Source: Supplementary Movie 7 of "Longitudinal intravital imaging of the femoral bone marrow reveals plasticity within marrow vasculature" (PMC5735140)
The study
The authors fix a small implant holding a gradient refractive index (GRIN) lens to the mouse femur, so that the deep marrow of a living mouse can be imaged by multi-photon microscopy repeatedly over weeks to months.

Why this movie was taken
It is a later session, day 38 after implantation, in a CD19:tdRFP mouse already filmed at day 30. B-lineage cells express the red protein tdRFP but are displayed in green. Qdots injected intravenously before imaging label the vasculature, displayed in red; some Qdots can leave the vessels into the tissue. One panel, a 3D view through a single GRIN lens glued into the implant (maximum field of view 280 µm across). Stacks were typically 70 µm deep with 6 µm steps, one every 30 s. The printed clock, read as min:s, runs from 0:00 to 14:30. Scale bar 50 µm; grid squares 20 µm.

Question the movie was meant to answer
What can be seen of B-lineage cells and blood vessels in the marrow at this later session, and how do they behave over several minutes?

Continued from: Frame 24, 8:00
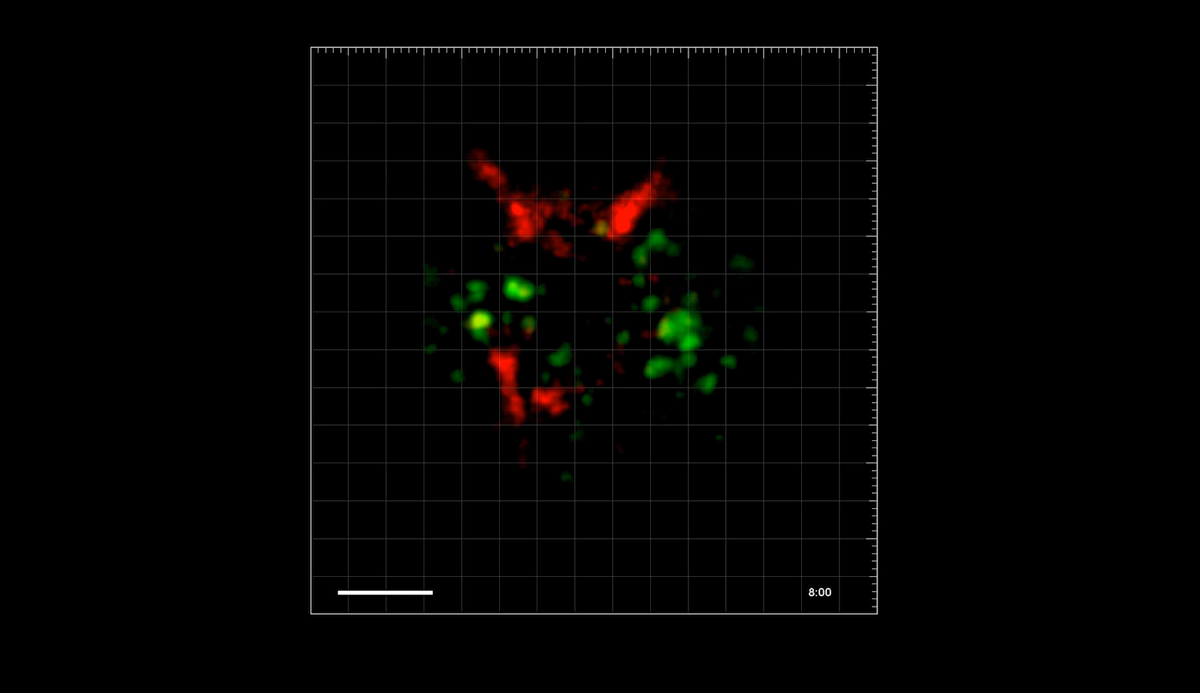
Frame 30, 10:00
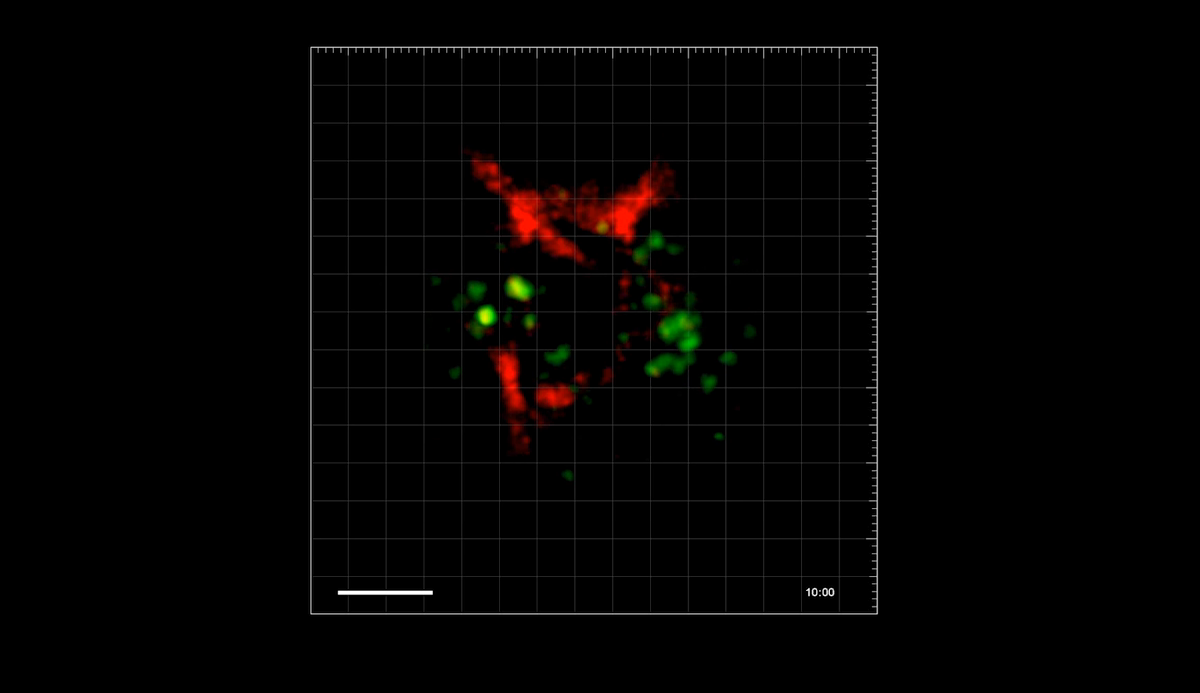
The vessel network keeps its layout while its finer branches again vary in detectable Qdot. By 10:00 Qdot fills a broad bridge between the upper vessels, a long continuous inner arm of the left one, and the lower vessel's tail. Many tdRFP cells dim at this last step, so depth shift probably contributes, as at 7:00.

Beside the larger B-lineage cluster, Qdot gathers again by 9:00, persists at 9:30 and is broken up at 10:00. Its recurrence at this site makes my dismissal of a dim vessel at 8:00 too strong. Flecks from the lower side branch toward the right upper vessel might mark another fine channel, but leaked Qdot remains possible.

Most B-lineage cells hold their places. The bright cell beyond the lower vessel's upper end is the exception: it continues a shift begun near 7:00, moving about 3–5 µm by 9:30, mainly sideways toward the bright central pair, and then settles. From 7:00 to 9:30 it covers about 5 µm, or 2 µm/min. The gap to the pair closes from about 27 to 22 µm, a dimmer neighbour becomes separately visible behind it, and its distance from the lower vessel hardly changes. Nearby cells stay put, so it is probably crawling, perhaps after losing contact with that neighbour.

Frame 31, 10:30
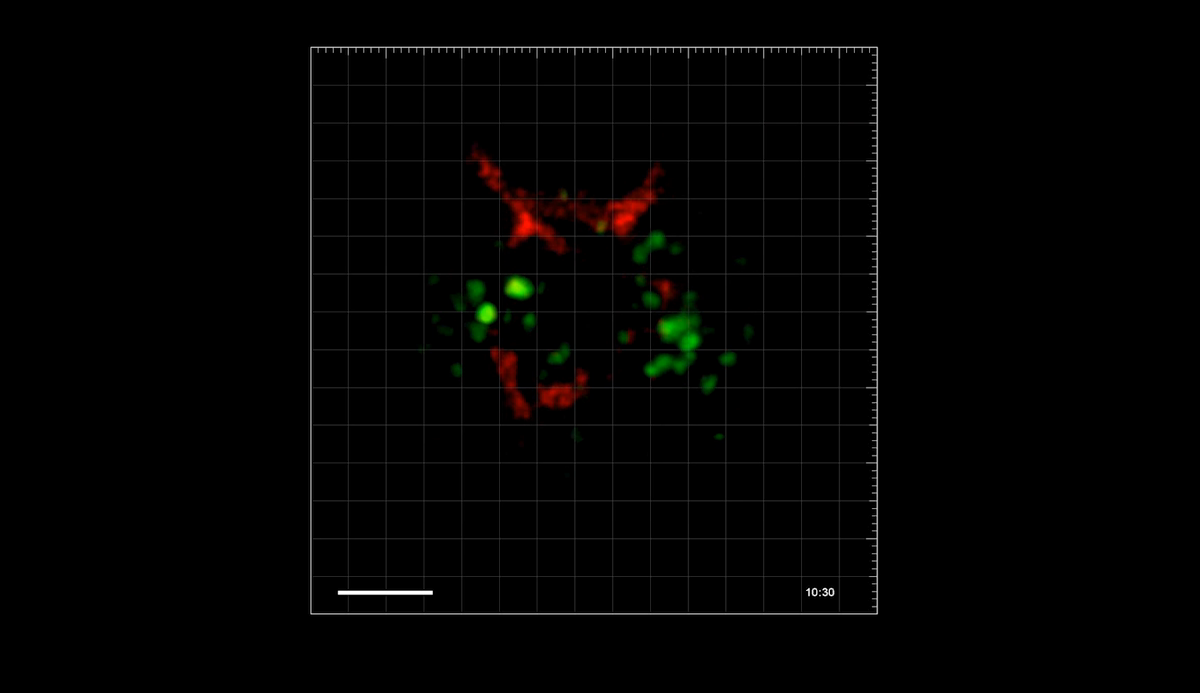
The vessel network loses detectable Qdot almost everywhere within 30 s, but its main layout survives. Both upper vessels dim and look thinner, the bridge persists faintly, the left vessel's inner arm shortens and the lower vessel loses its tail. Qdot overlap falls at the same step on B-lineage cells well away from these vessels, including the bright pair and the small central cell, while their tdRFP stays strong. Coordinated constriction or clearance from blood would not explain that so quickly; reduced Qdot detection is likelier, so the apparent thinning is probably not real narrowing. tdRFP hardly changes overall, although a few faint cells appear or fade, so any depth shift was small.

The flecks between the lower side branch and right upper vessel mostly vanish, weakening my fine-channel suggestion. Beside the larger cluster, Qdot instead condenses into one patch, still compatible with a dim vessel or local leakage.

The B-lineage cells hold position, and the bright cell that shifted earlier remains settled.

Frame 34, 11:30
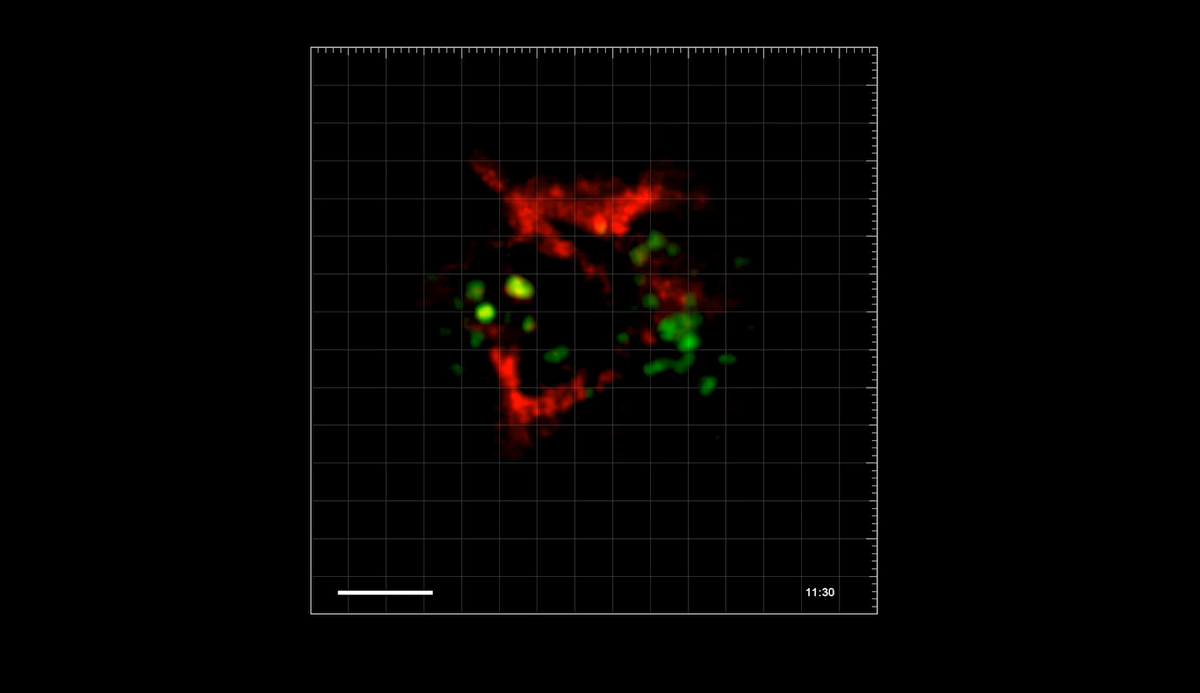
The vessel network drops to its faintest detectable Qdot yet, at 11:00, then returns within 30 s at its most extensive. By 11:30 a broad sheet joins the upper vessels, the left one's inner arm curves deeper into the marrow, and the lower vessel, tail and side branch form one continuous structure. Regrowth or coordinated dilation could not do this so fast. Overlap on the bright B-lineage cells rises with the vessels, while tdRFP brightness hardly changes, so changing Qdot detection probably dominates, though flow or slight tissue movement may contribute.

Beside the larger B-lineage cluster, Qdot now spreads among the cells and toward the right upper vessel. Its return with the network favours dim vessels at another depth, but the diffuse edges still allow leakage. The side branch also reaches further toward this cluster, partly reviving the fine-channel idea I had weakened.

The B-lineage cells barely move, including the small one at the right upper vessel's edge, so retention still fits.

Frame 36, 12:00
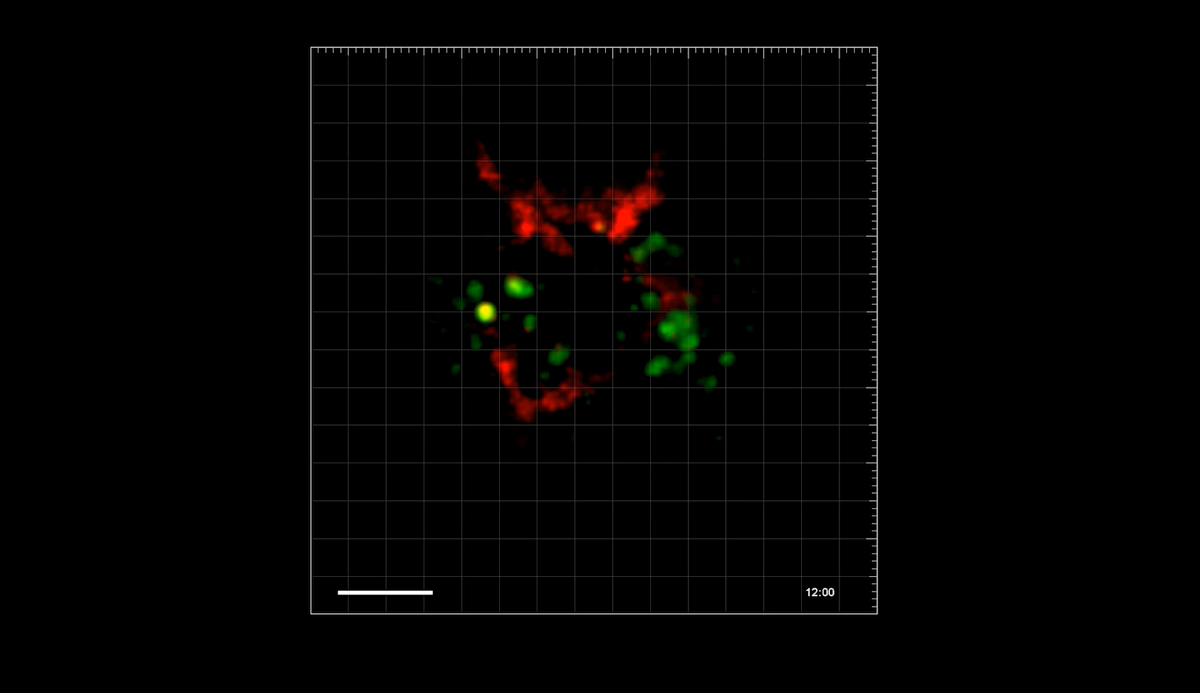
The vessel network gives up much of what it gained at 11:30 while keeping its framework. The sheet between the upper vessels thins to a ragged bridge, the left vessel's inner arm shortens and the lower vessel loses its tail, yet both upper trunks and the lower vessel with its side branch stay filled. Such quick reversal again rules out remodelling. A uniform change in Qdot detection, favoured at 11:30, now fits less well: one of the two brightest B-lineage cells gains Qdot overlap while the central pair loses much of its own. Many tdRFP cells dim slightly and a few appear, so slight tilt or depth movement probably contributes, perhaps alongside uneven plasma filling.

Beside the larger cluster, Qdot narrows to a streak pointing toward the right upper vessel, compatible with a dim vessel but not proof of one.

The B-lineage cells stay in place. One beside the cluster looks rounder and more distinct from its neighbours, perhaps through reshaping or a changed optical section.

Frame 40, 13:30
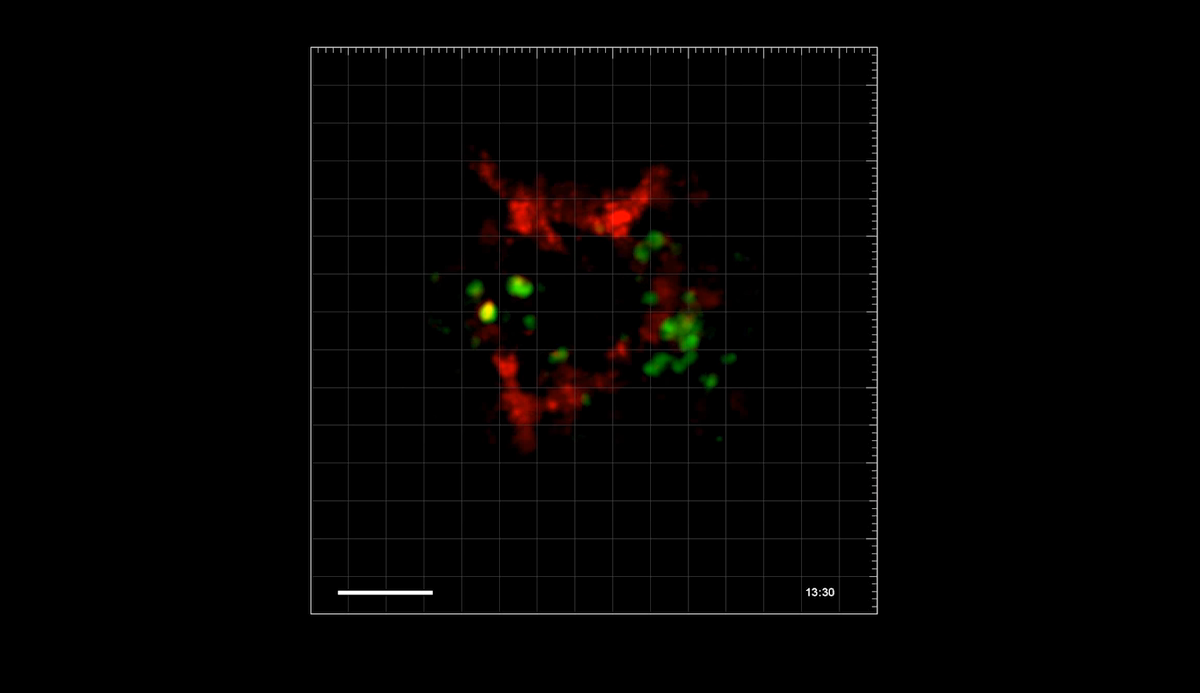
The vessel network becomes extensive again, after thinning until 13:00 and then recovering detectable Qdot within 30 s, though it carries less than at 11:30. At 13:30 the upper bridge is broad, the lower vessel and tail are wider, and Qdot runs from beside the right upper vessel through the larger B-lineage cluster toward a bright patch near the side branch, almost closing a vascular loop. Much the same route appeared at 11:30, which strengthens the case for dim vessels linking these segments, although gaps and diffuse edges still allow leakage. Faint Qdot also appears elsewhere and overlap on the brightest B-lineage cells rises in step, so better Qdot detection or slight tissue movement probably contributes alongside flow.

The B-lineage cells stay in place, consistent with retention. The small cell at the right upper vessel's edge loses much of its Qdot overlap by 13:00 and regains it at 13:30 without moving, so my 8:00 argument from persistent overlap was too strong; its fixed position remains the better evidence for wall contact.

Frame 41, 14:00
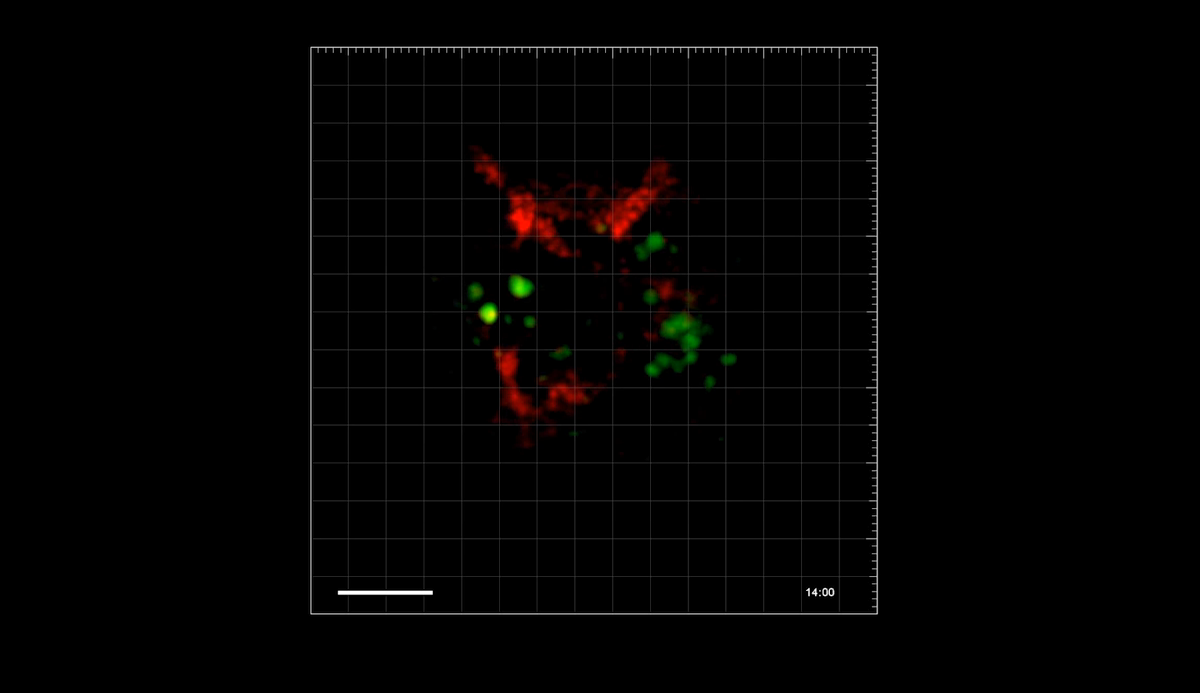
The vessel network loses much of the extra Qdot it showed at 13:30, but not evenly. The near-complete loop breaks up: the route through the larger B-lineage cluster shrinks to one patch and scattered flecks, the bright patch near the side branch almost vanishes, and the bridge and lower tail become ragged. Yet both upper trunks stay filled, and the left vessel's inner arm reaches slightly further into the marrow. About half of the visible tdRFP cells also dim by a fifth or more, so both signals fall together. A depth shift or a general loss of detection could do that, while the lengthening arm points to some tilt or uneven filling as well. The loop therefore remains a possible set of dim vessels, not a demonstrated circuit.

The B-lineage cells keep their places, consistent with retention. The brightest cells lose part of their Qdot overlap but keep strong tdRFP, again arguing against stable uptake as the main cause of that overlap. The elongated cell near the side branch is one of the many that dim without moving.

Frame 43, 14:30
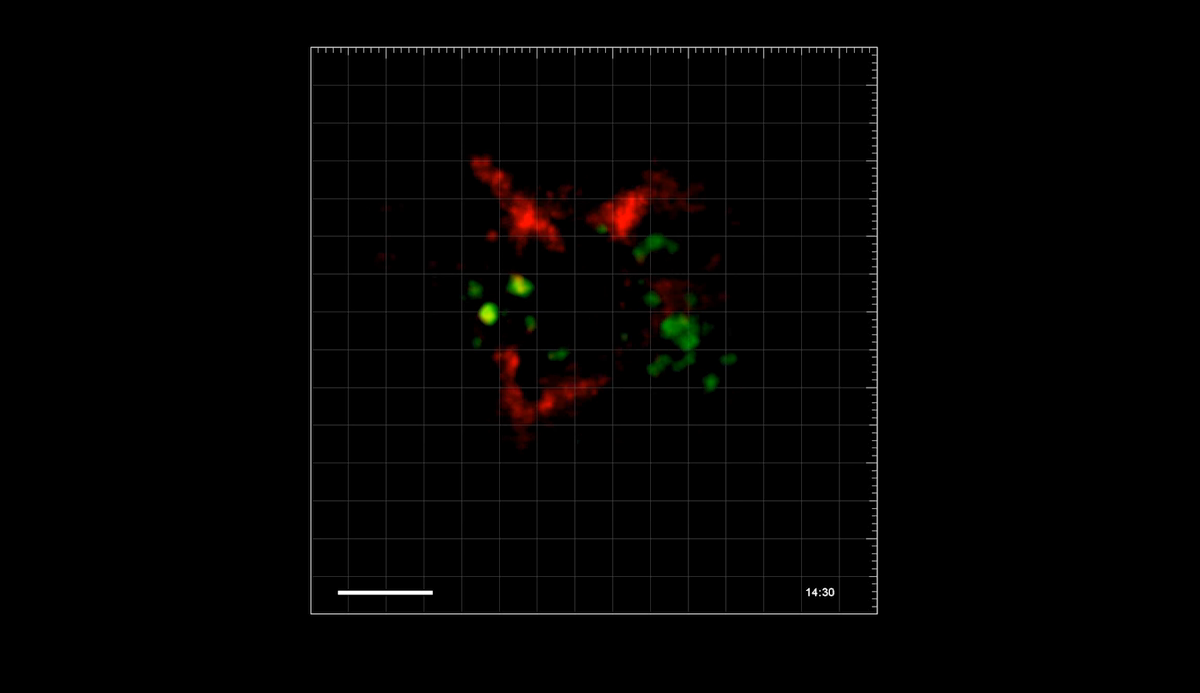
The vessel network ends the session by redistributing detectable Qdot within its lasting layout. The left upper vessel fills into one continuous tube as its outer gap closes, and the lower side branch becomes an even tube reaching outward, while the bridge between the upper vessels breaks and the far end of the right one spreads into faint prongs. Opposite changes in 30 s fit uneven plasma filling or slight tilt better than a uniform change in detection, and not remodelling. Beside the larger B-lineage cluster, Qdot broadens into a dim haze, leaving vessel versus leakage unresolved.

The B-lineage cells stay put. The central pair regains Qdot overlap while the brightest cell's hardly changes, and the small cell at the right upper vessel's edge has lost most of its own without moving, so overlap remains poor evidence of uptake or contact. Over 14.5 minutes, once a common drift is removed, twelve of thirteen well-followed cells end within about 2 µm of their start, which suggests retention, probably by stroma. The bright cell beyond the lower vessel is the exception, displaced about 9–10 µm. Most faint peripheral tdRFP cells have faded from view, probably through slow depth drift or bleaching rather than departure.

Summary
In marrow generally, stromal cells hold and nourish developing B cells beside thin-walled sinusoids, through which B cells enter and leave blood. Here, lasting Qdot-filled vessels, 8–14 µm wide, run among tdRFP B-lineage cells that mostly stay put. At 0:00 three main vessel segments contain Qdot. By 4:30 the bridge between the upper vessels and the lower side branch are filled; both are reduced at 8:00, extensive at 11:30 and changed again at 14:30. Parts return along the same routes within 30 s, so these are not vessels growing or regressing. At day 30 in the same mouse, total Qdot signal changes by only about 1% between typical steps, against some 20% here, so variable detection is a strong candidate. tdRFP follows Qdot at some steps but not overall, so depth shift is only part of the cause; uneven plasma filling is possible but untested.

After subtracting a shared drift of 2–3 µm, twelve of thirteen well-followed cells end within about 2 µm of their start. In tibial marrow B cells have a mean displacement rate near 0.5 µm/min (PMC11466647), or about 7 µm in this time, so these cells are notably still, which suggests retention. One bright cell moves 9–10 µm.

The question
The movie answers it partly. It shows clearly that at day 38 the marrow still contains Qdot-filled vessels and B-lineage cells, mostly outside the main vessels. About 24 tdRFP peaks are distinct at 0:00, over 40 at 6:30 and 21 at 14:30; faint cells come into view and fade while the brightest do not dim, so depth drift or bleaching is likelier than mass departure. Day 30 shows 80–90, but different depth or display could account for part of that, and individual cells or vessels could not be matched between sessions.

Behaviour is fairly clear: nearly all followed cells stay and one crawls. No followed cell is convincingly seen entering or leaving a vessel. Flow, permeability, true width and vessel type remain unresolved. Calvarial sinusoids measured 14–28 µm (PMC7156750), wider than these, so sinusoid identity is not shown. Qdot overlap with tdRFP comes and goes, and tdRFP does not identify B-cell stage.

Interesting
1. The bright cell beyond the lower vessel averages about 0.65 µm/min, with roughly 5 µm of its path between 7:00 and 9:30. It moves toward a bright pair, and a Qdot tongue between it and the vessel fades as this begins. It may be crawling or detaching from a neighbour; whether the tongue matters is a guess. Confidence is moderate, because overlapping cells could be confused. Three-dimensional tracking over hours, with stage markers and CXCR4 or VLA-4 blockade, would test this.

2. Qdot repeatedly appears beside and within the larger B-lineage cluster (4:30, 11:30, 14:30). It rises and falls with the lower side branch far more closely than with the left upper vessel, which favours a dim vessel continuous with that branch, but movement of one tissue region could do the same. Leaky tissue or macrophages remain possible. An endothelial reporter, large dextran and a macrophage label would separate these.

3. A small tdRFP cell stays at the right upper vessel's edge throughout, though its Qdot overlap fluctuates and is mostly lost at the end. It could be perivascular, adherent inside the lumen or paused while crossing. Its fixed position is well supported, but which side of the wall it occupies is unknown. Finer depth sampling with labelled endothelium and a brief intravenous anti-CD45 or anti-CD19 label would tell.

